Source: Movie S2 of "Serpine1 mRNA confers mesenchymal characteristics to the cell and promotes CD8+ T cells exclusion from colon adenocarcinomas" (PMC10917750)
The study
The authors work with NMuMG cells, a non-transformed mouse mammary gland epithelial line that can be driven through epithelial-mesenchymal transition. They ask what the Serpine1 gene, its mRNA and its protein (a serine protease inhibitor) each do to cell behaviour, by overexpressing or deleting it.

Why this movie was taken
It is a wound-healing (gap) assay on cells lacking Serpine1. Top panel, labelled Control: control NMuMG cells. Bottom panel, labelled Serpine1-/-: NMuMG cells with a CRISPR-Cas9 deletion of about 2.9 kb from the promoter to the second exon. Cells were grown on both sides of a culture insert, which was removed to leave a cell-free gap of nominally 400 µm. Greyscale transmitted-light images, no fluorescent marker; the two panels differ in brightness. The printed clocks run from 0 to 24 h (about 146 distinct frames, so roughly 10 min apart; the paper gives 10 min in one place and 20 min in another). No scale bar.

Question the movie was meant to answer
How do cells on each side of the gap behave over a day, and does this differ between control and Serpine1-/- cells?

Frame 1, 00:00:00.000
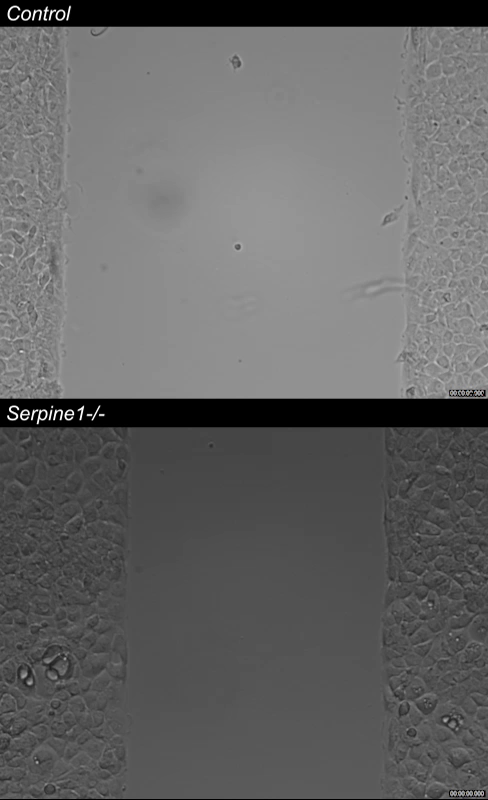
Two NMuMG epithelial sheets face each other across bare substrate in each panel, and the question is how they will move into it. In such sheets, E-cadherin junctions hold neighbours together while integrins grip the matrix. A free edge normally releases front-row cells from contact on one side; they extend Rac- and actin-driven lamellipodia and pull followers through their junctions. Serpine1 encodes PAI-1, which inhibits the plasminogen activators uPA and tPA and also binds vitronectin, where it can compete with integrins and uPAR. Its loss could therefore alter matrix proteolysis, adhesion or junctional cohesion, and the direction of the effect cannot be assumed.

At time zero both genotypes form confluent, cobblestone-like layers, so the knockout cells can still build an epithelial sheet. Both margins are nearly straight, moulded by the insert, with no broad lamellipodia or leader-cell fingers: migration has barely begun. Because the insert left the space empty rather than scraping cells away, edge damage is probably slight. A few isolated cells or fragments lie in or beside the control gap, and some Serpine1-/- cells contain or surround large vacuole-like spaces, of unknown significance. The control gap starts visibly wider in the image, so without a scale bar, closure time alone will not be a fair comparison of migration speed.

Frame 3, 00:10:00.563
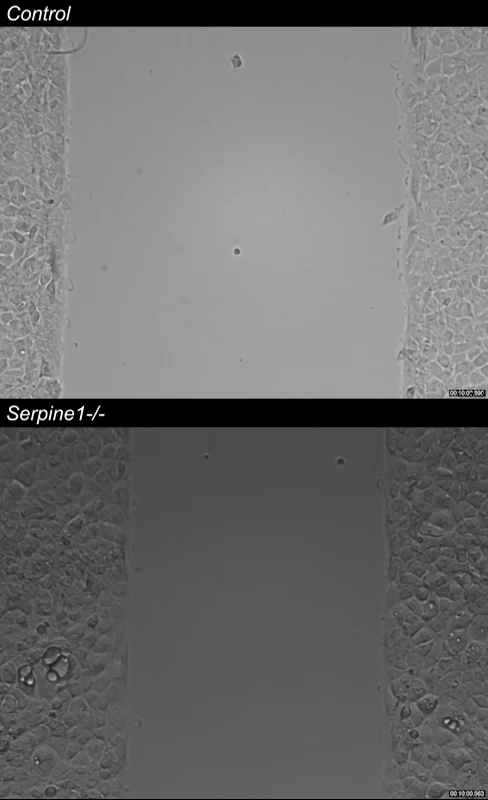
Within ten minutes of the first frame, edge cells are probably starting to protrude, while neither sheet has measurably advanced. Along both control margins, small crescent-shaped outlines now project a little beyond the cell bodies, most clearly on the right, where mainly dots and a few faint curves were visible before. They are probably the rims of early lamellipodia or ruffles, where Rac would drive Arp2/3-dependent branched actin against the membrane on the newly free side. A slightly different focus could also have made pre-existing thin rims easier to see, so their persistence will be the test.

The Serpine1-/- margins show only a few similar small outlines, but the darker image hides thin membrane, so this is not yet evidence of weaker protrusion. Cells behind both fronts keep their packed arrangement, consistent with protrusion preceding traction on the followers. The large vacuole-like spaces in the knockout sheet persist.

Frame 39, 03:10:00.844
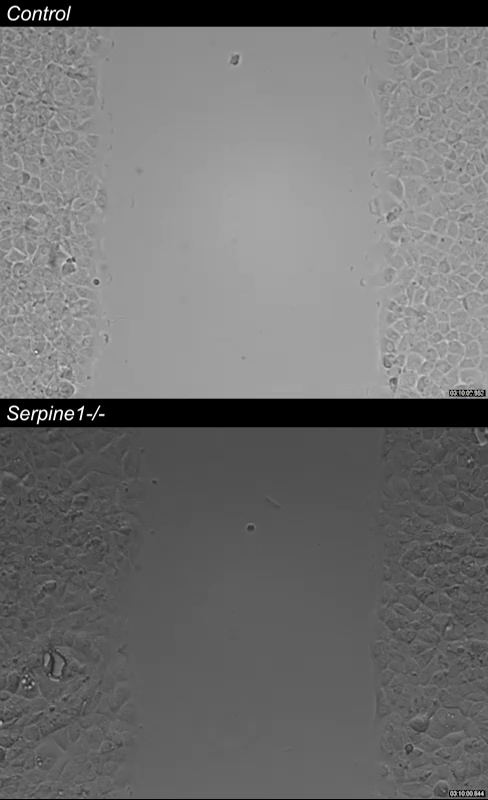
The control sheets have begun advancing collectively, while the Serpine1-/- sheets lag behind. Both control fronts move in steadily and narrow the gap by roughly a sixth, the left front somewhat further. Thin crescent rims persist ahead of the cell bodies, which supports the earlier lamellipodium reading over a focus effect. Behind the right front, many cells look broader and flatter yet remain in contact, so spreading and traction probably both contribute. An elongated cell that sat just ahead of that margin has been met by the sheet.

The knockout margins stay almost still for about 1.5 to 2 h, then creep inward, closing only about a twentieth of the gap. The vacuole-like structure deeper in the left sheet barely shifts, suggesting that front-row spreading drives this advance. Loss of PAI-1 might alter uPAR- and integrin-dependent adhesion turnover, but density or clonal differences could also delay the start, and the faint knockout edges limit precision.

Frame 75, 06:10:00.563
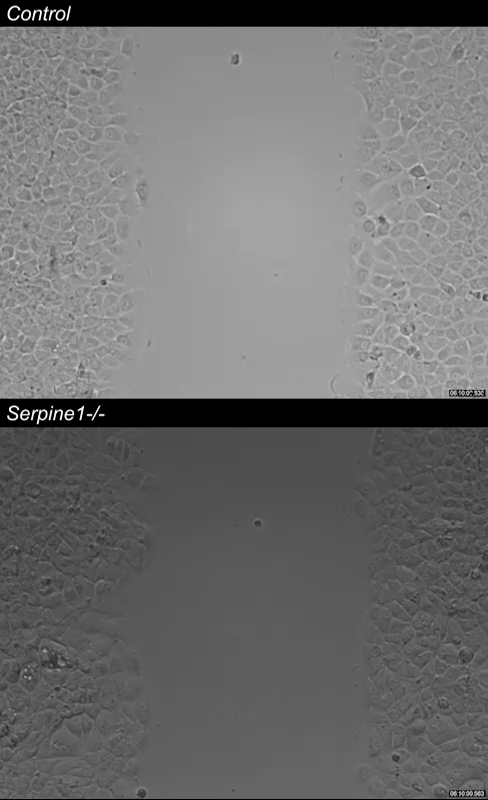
The control sheets keep advancing at a fairly even pace, and the Serpine1-/- sheets still move more slowly. Control cells have now covered about a third of their original gap and knockout cells about a ninth; over this interval the control fronts took roughly three times more ground. The two gaps are now similar in width, so comparison becomes fairer from here.

In control, dark clumps riding on the front rows move less than the edge ahead of them, while the cells around them become broader, and some elongate toward the gap. One clump is the elongated body that the right sheet met earlier: it has become compact and stays nearly in place while the sheet passes around it, so it is probably a dying cell or debris. The living front cells seem to spread and pull followers through intact junctions, probably with integrin-based traction; no cells scatter away.

The left knockout front turns wavy, with flattened cells in its recess, and advances unevenly. Deeper in that sheet, the large vacuole-like space shrinks to a granular cluster, perhaps by fluid loss or closure by neighbours. Slower traction or adhesion turnover without PAI-1 is possible, but untested here.

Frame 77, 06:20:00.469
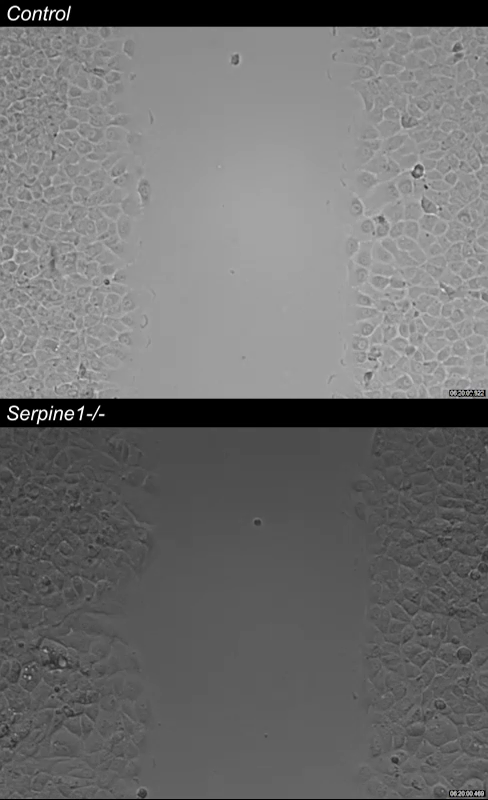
Individual cells change shape inside the control sheet faster than either front advances. Behind the right margin, a dark polygonal cell pulls in its corners and becomes a compact, rounded body with a bright centre. A neighbour nearer the gap also darkens and becomes more compact. The first probably shows cortical actomyosin tightening as substrate adhesion loosens, as in mitotic rounding. Early apoptosis or extrusion could look similar, and without visible chromosomes or daughter cells the frames cannot decide. The surrounding cells stay joined, so the sheet accommodates the change without opening.

At the control edges, thin crescents appear, fade or shift within these ten minutes, while the cell bodies behind them creep forward only slightly. That turnover fits lamellipodia that extend and fold back repeatedly, with slower traction turning some of it into net advance. The Serpine1-/- fronts show no clear net movement, and the left one keeps its wavy outline; ten minutes is too short to compare speeds.

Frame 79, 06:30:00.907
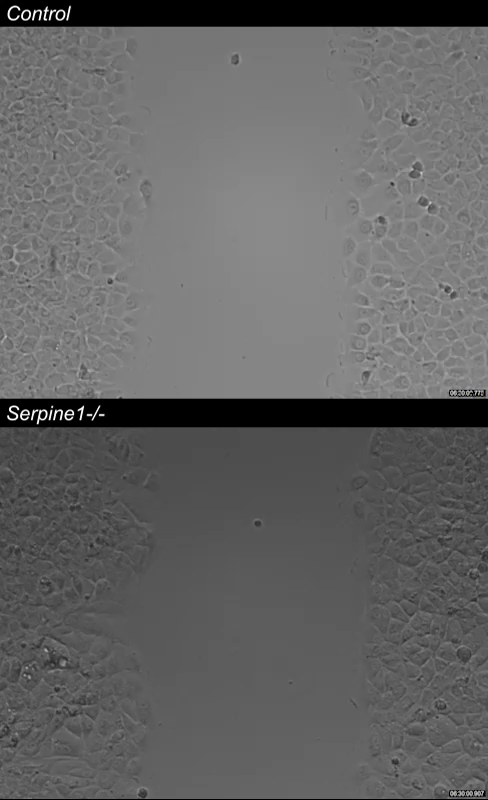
Several compact cells in the control right-hand sheet resolve into pairs, which strengthens the mitosis reading for the cell that had just rounded up: a cleft now separates it into two small, touching bodies, as when an actomyosin ring completes cytokinesis. A nearby angular dark cell also becomes a pair, and another behind the margin takes on a notched, crescent-like shape. Yet that angular cell never visibly rounded first, and the bodies are small and dark, so apoptotic fragmentation remains possible for some. Real daughters should re-spread and rejoin the sheet; dying cells should shrink or be shed.

The control fronts meanwhile creep inward on both sides. A dark body a row or two behind the left edge moves forward with it, as expected if junctions transmit traction to followers. The division-like events lie behind the edge, so they are unlikely to drive this advance. The Serpine1-/- fronts show little net movement, although two upper right edge cells now have clearer rounded outlines, perhaps partly from focus.

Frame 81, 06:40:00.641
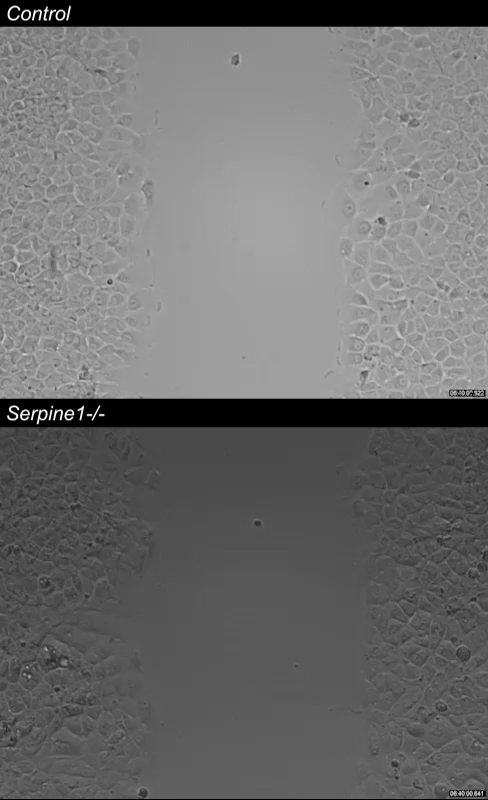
Most of the newly paired cells in the control right-hand sheet are re-spreading and rejoining it, the outcome the previous note set for real daughters. The dark, compact pairs have become flatter, paler bodies, and their places are filled by cells in contact with neighbours. This fits cortical tension relaxing and adhesions re-forming after cytokinesis, so mitosis is now the better reading for those pairs. The brighter image exaggerates the paling, but a dark clump near the front stays dark, so brightness alone does not explain it. That clump could be dying cells or debris. The notched cell higher up has meanwhile resolved into two dark bodies, so it too probably divided and is simply a step behind.

Both control fronts creep forward, with thin rims renewed ahead of their cell bodies, so the sheet accommodates these rounded cells while it migrates.

The Serpine1-/- fronts do not clearly advance; their upper right edge cells lose their crisp outlines, favouring focus over a shape change.

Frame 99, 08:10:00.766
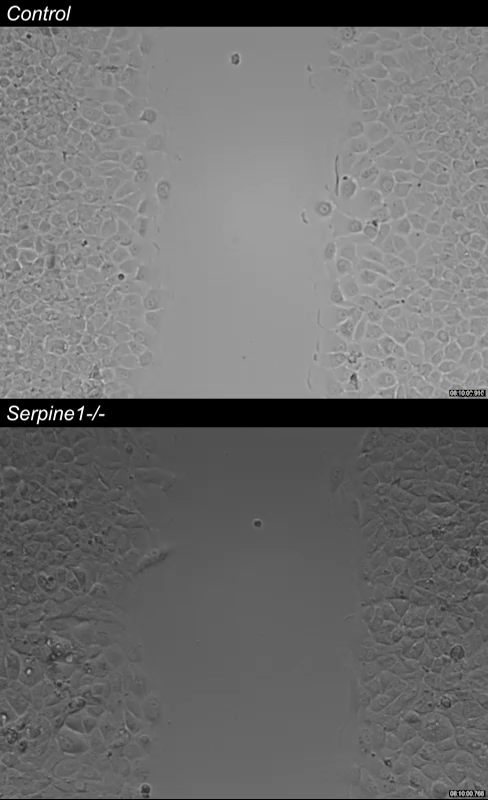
Both genotypes now advance unevenly, with individual edge cells moving ahead of their neighbours. On the right control front, a cell with a clear nucleus moves about one cell diameter beyond the margin, behind a broad curved rim that reforms repeatedly. Its persistent fan suggests sustained Rac-driven lamellipodial protrusion, with traction on new adhesions drawing the cell body forward. Thin, flat cytoplasm seems to bridge it to followers, so it behaves more like a leader than an escaping cell, though its junctions cannot be resolved. On the left control front, another edge cell steadily gains ground. The control gap narrows by about a fifth.

The Serpine1-/- fronts have sped up since their slow start, but still move at a little under half the control rate. One cell on the left bulge elongates obliquely into the gap, and an upper right edge cell shifts clearly ahead, so earlier changes there were not only focus. Without PAI-1, cells can still polarise and protrude; slower adhesion turnover or traction could explain the lag, but neither is measured.

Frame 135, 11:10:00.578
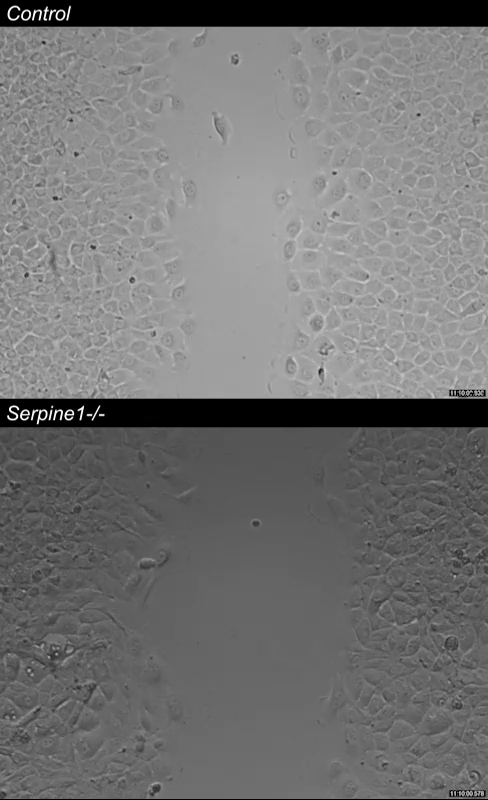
The control sheets keep closing collectively, but one cell now leaves the left front. It first projects from the edge as a small triangle and stays nearly in place for about an hour, then within the last half hour lies more than a cell length further into the gap as a compact spindle with no visible contact to the sheet. Abrupt loss of a junction or rear adhesion could cause that jump; EMT cannot be inferred from one cell. The right leader keeps its small lead while its followers advance almost equally, supporting the leader reading.

Control cells cover over a third of the remaining gap; the Serpine1-/- cells cover about a sixth, a little under half as much ground, although this is among their fastest stretches so far. On the left knockout bulge, the elongated edge cell shortens into a broad nucleated cell that keeps the lead, and two rounded bodies appear just behind it from about 09:20. They could be mitotic daughters, but by 11:10 one has flattened while the other is still dense, which is slow for re-spreading. Nearby cells stretch toward the gap. Slower closure therefore coexists with active polarisation, which points to less efficient net traction or coordination, untested here.

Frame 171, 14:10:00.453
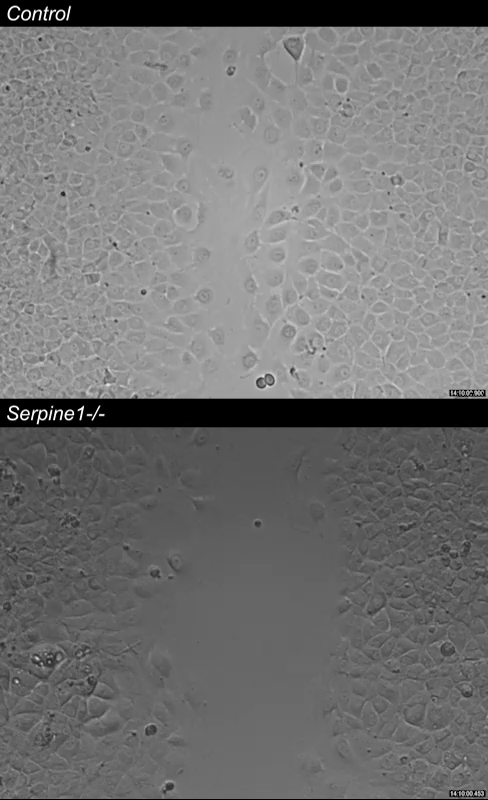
The control sheets close at least half of their remaining gap, and about four-fifths if the thin cytoplasm at their edges is counted, while the Serpine1-/- sheets cover roughly a tenth of theirs, or perhaps a third of the control's distance. A left control leader moves steadily ahead toward the opposing right leader, and thin cytoplasm now nearly spans the space between them. Actual contact, where E-cadherin junctions could form and arrest protrusion, cannot be resolved.

The control cell that had left its sheet stretches, rounds up around 13:10, is paired by 13:30, then flattens near the right front. It probably completed mitosis, so leaving the sheet did not end its proliferation. Other cells behind the right front round and pair, and most then re-spread; proliferation and advance thus coexist, but the frames do not show that division drives closure.

On the left knockout bulge, the dense body behind the leader never re-spreads, acquires small fragments and becomes granular, so death or debris is more likely than a slow daughter. A second dark clump appears near the lower left front at 11:40 and stays compact to 14:10. Such bodies might locally impair the front, but cannot explain the slower advance on both sides.

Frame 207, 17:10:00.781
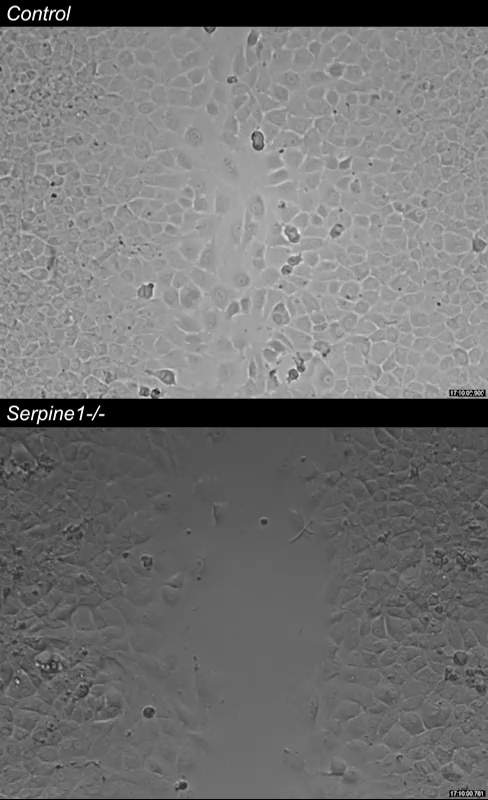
The control fronts have now met along most of the gap and are merging. Front cells interdigitate or lie edge to edge, and only narrow pale strips remain, which could be open substrate or very thin cytoplasm. Advance slows where they meet, consistent with contact inhibition of locomotion and new E-cadherin junctions, though neither is resolved here.

Mitotic rounding briefly works against closure. From 15:20 to 16:10 several adjacent cells along the upper right front darken and draw in, some as clear pairs, leaving a rounded open patch with a smooth contracted border; by 16:30 flattened cells cover most of it. Behind the left front, a cell that rounds at 14:50 and has two bodies by 15:10 leaves a crescent-shaped hole, which neighbours refill by 16:00. Spreading may have relieved density-dependent arrest, perhaps through YAP or stretch signalling (in other epithelia stretch promotes division through Piezo1 [PMC12571905]), but many divisions occur as closure finishes.

The Serpine1-/- fronts cover roughly a fifth of their remaining gap yet stay well apart. A flat edge cell on the left bulge draws up from about 16:00 and is cleft in two by 17:10, possibly a division, while the dense body beside it stays compact. Knockout cells still reshape at the edge, but their advance remains slow.

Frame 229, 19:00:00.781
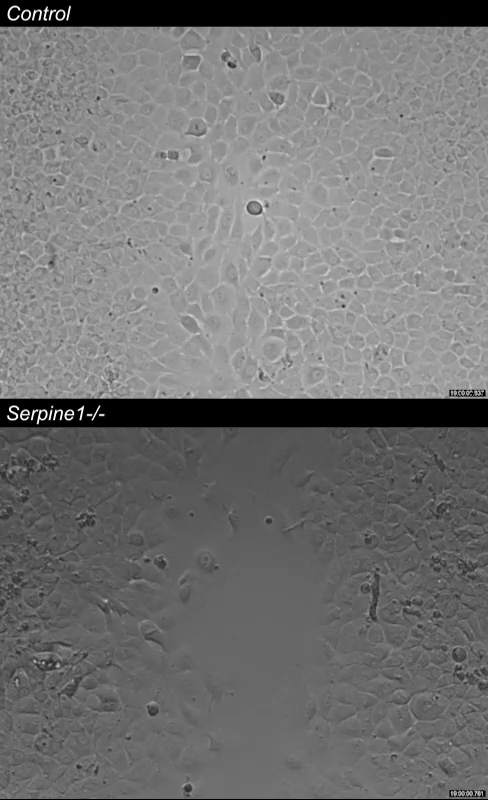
The control sheets have become practically one epithelium: cells from both sides now share borders along the former seam, and most of the pale strips of the last note have filled, leaving patches that may be thin cytoplasm. Net advance has nearly stopped, as expected once free edges are lost. Mitosis continues here: successive cells near the seam round up, pair and flatten, typically within 20 to 40 minutes, and another is round at 19:00. Farther right, a compact pair pulls clear gaps from its neighbours that have largely closed twenty minutes later, so the sheet absorbs local contraction. A granular clump low at the seam never re-spreads, favouring dying cells or debris.

The Serpine1-/- gap narrows only by perhaps a tenth, mostly near the top. On the left bulge, a broad nucleated cell spreads ahead of a slender neighbour. Behind the left front, a streaked dark cell and a sharp-edged cell appear at the end of the interval, probably by local contraction. Behind the right front, a dark strand builds up between about 18:20 and 19:00, with a round body stuck to it, and other compact clumps darken farther back. Their beaded, dense look suggests dying cells and debris gathering on the sheet rather than contracted living cells, but it appears too late to explain the earlier lag.

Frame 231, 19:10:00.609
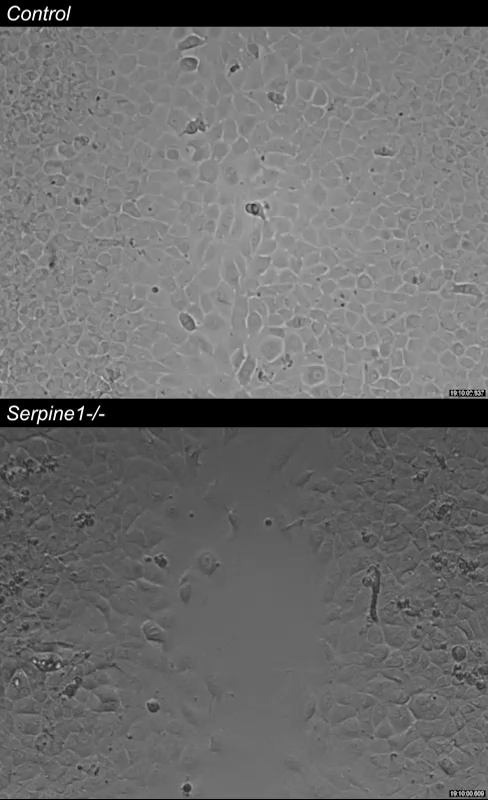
Individual control cells are now remodelling faster than the joined sheet moves. The round cell at the seam becomes a smaller two-lobed body with a tapering extension, which fits early cytokinesis, although its abrupt shrinkage and irregular outline leave apoptosis open; re-spreading will be the test. Lower on the left side of the seam, a bright-edged angular cell draws into a compact oval, probably as cortical actomyosin tightens before mitosis. An oval cell farther right narrows and shows a midline mark, perhaps a cleavage furrow, while the small pair left of the seam has largely flattened into the sheet. Neighbours stay joined throughout, so these contractions do not reopen the former gap.

The Serpine1-/- fronts show no clear net advance. Behind the left one, the streaked dark cell loses its sharp contours without leaving a hole, as expected of a brief contraction. The sharp-edged cell nearer the gap keeps its outline and shows a line across it, perhaps before division. The dark strand behind the right front barely changes, which separates it from such transient cell contractions and favours debris.

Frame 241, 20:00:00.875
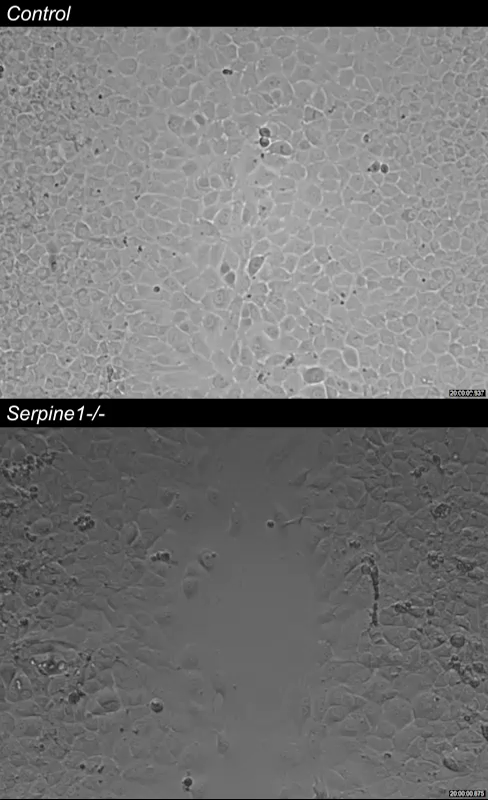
The control epithelium now spends its activity on dividing rather than advancing, and several cells near the former seam complete visible mitoses. One slender seam cell draws into a dense oval by 19:40, splits into two touching bodies at 19:50, and both are flattening at 20:00. The compact oval lower left of the seam and the narrow cell farther right both become pairs by 19:20 and then re-spread, confirming mitosis as the better reading for each. The two-lobed cell passes that test only partly: its larger body flattens, but a much smaller dark companion shrinks, so debris or partial death remains possible. Fresh pairs at 20:00 show that division continues. Neighbours refill the space each time, probably because junctions persist through cortical contraction.

The Serpine1-/- fronts gain little ground. A bright-edged cell behind the left front appears as a pair at 19:20 and flattens within ten minutes, probably another division, so proliferation continues while the gap stays open.

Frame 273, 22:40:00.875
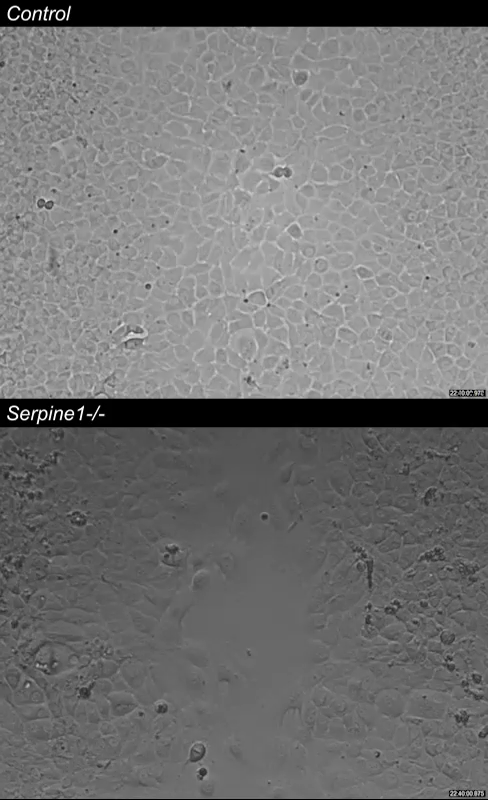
The control epithelium keeps dividing while consolidating the closed gap, so its former seam becomes hard to distinguish from the rest of the sheet. Round cells and pairs appear in successive places, including far behind the seam by 22:40. The pairs near the seam at 20:00 and 20:50 are no longer recognisable within half an hour, consistent with cytokinesis and re-spreading. At 22:10 one flat cell left of the seam shows parallel dark bars, possibly separating chromosomes. A dark cell at lower left now has bright gaps around it; contraction before division and extrusion both remain possible.

The Serpine1-/- sheets still advance, covering about a fifth of their remaining gap, at least as much in the middle and lower parts as near the top, although the middle stays widest. Below the left bulge, an edge cell stretches into a dark triangle by 22:00, then flattens by 22:40, leaving a smooth concave margin. Local contractile tension there may oppose protrusion. At the lower left edge a cell rounds up from 22:20 and is crossed by a bar-like line by 22:30, probably a metaphase plate. Without Serpine1, cells still spread, reshape and enter mitosis, but their net advance remains uneven.

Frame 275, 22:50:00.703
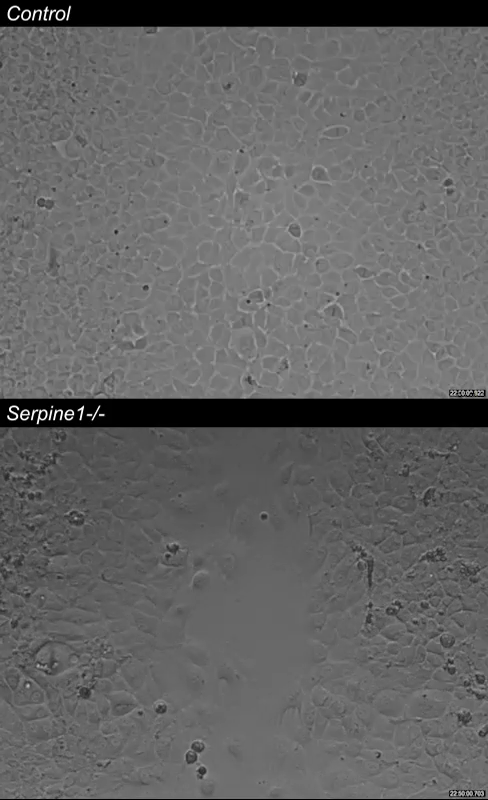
Cell division now clearly takes place at the edge of the open Serpine1-/- gap. The rounded cell at the lower left front, previously crossed by a bar-like line, becomes two touching bodies of similar size. This fits chromosome alignment followed by cytokinesis and supports the earlier mitosis suggestion; a separate dark body beside the pair was already there. The fronts make no clear net advance, so the lag is not explained by cells being unable to divide.

The control epithelium keeps accommodating its own divisions. The pair near the upper seam flattens into bordered cells within these ten minutes, while an oval cell to its right shows a midline bar, perhaps a metaphase plate or early furrow. At lower left, the cell with bright gaps around it has spread again and the gaps have mostly closed, favouring transient contraction, possibly around division, over extrusion.

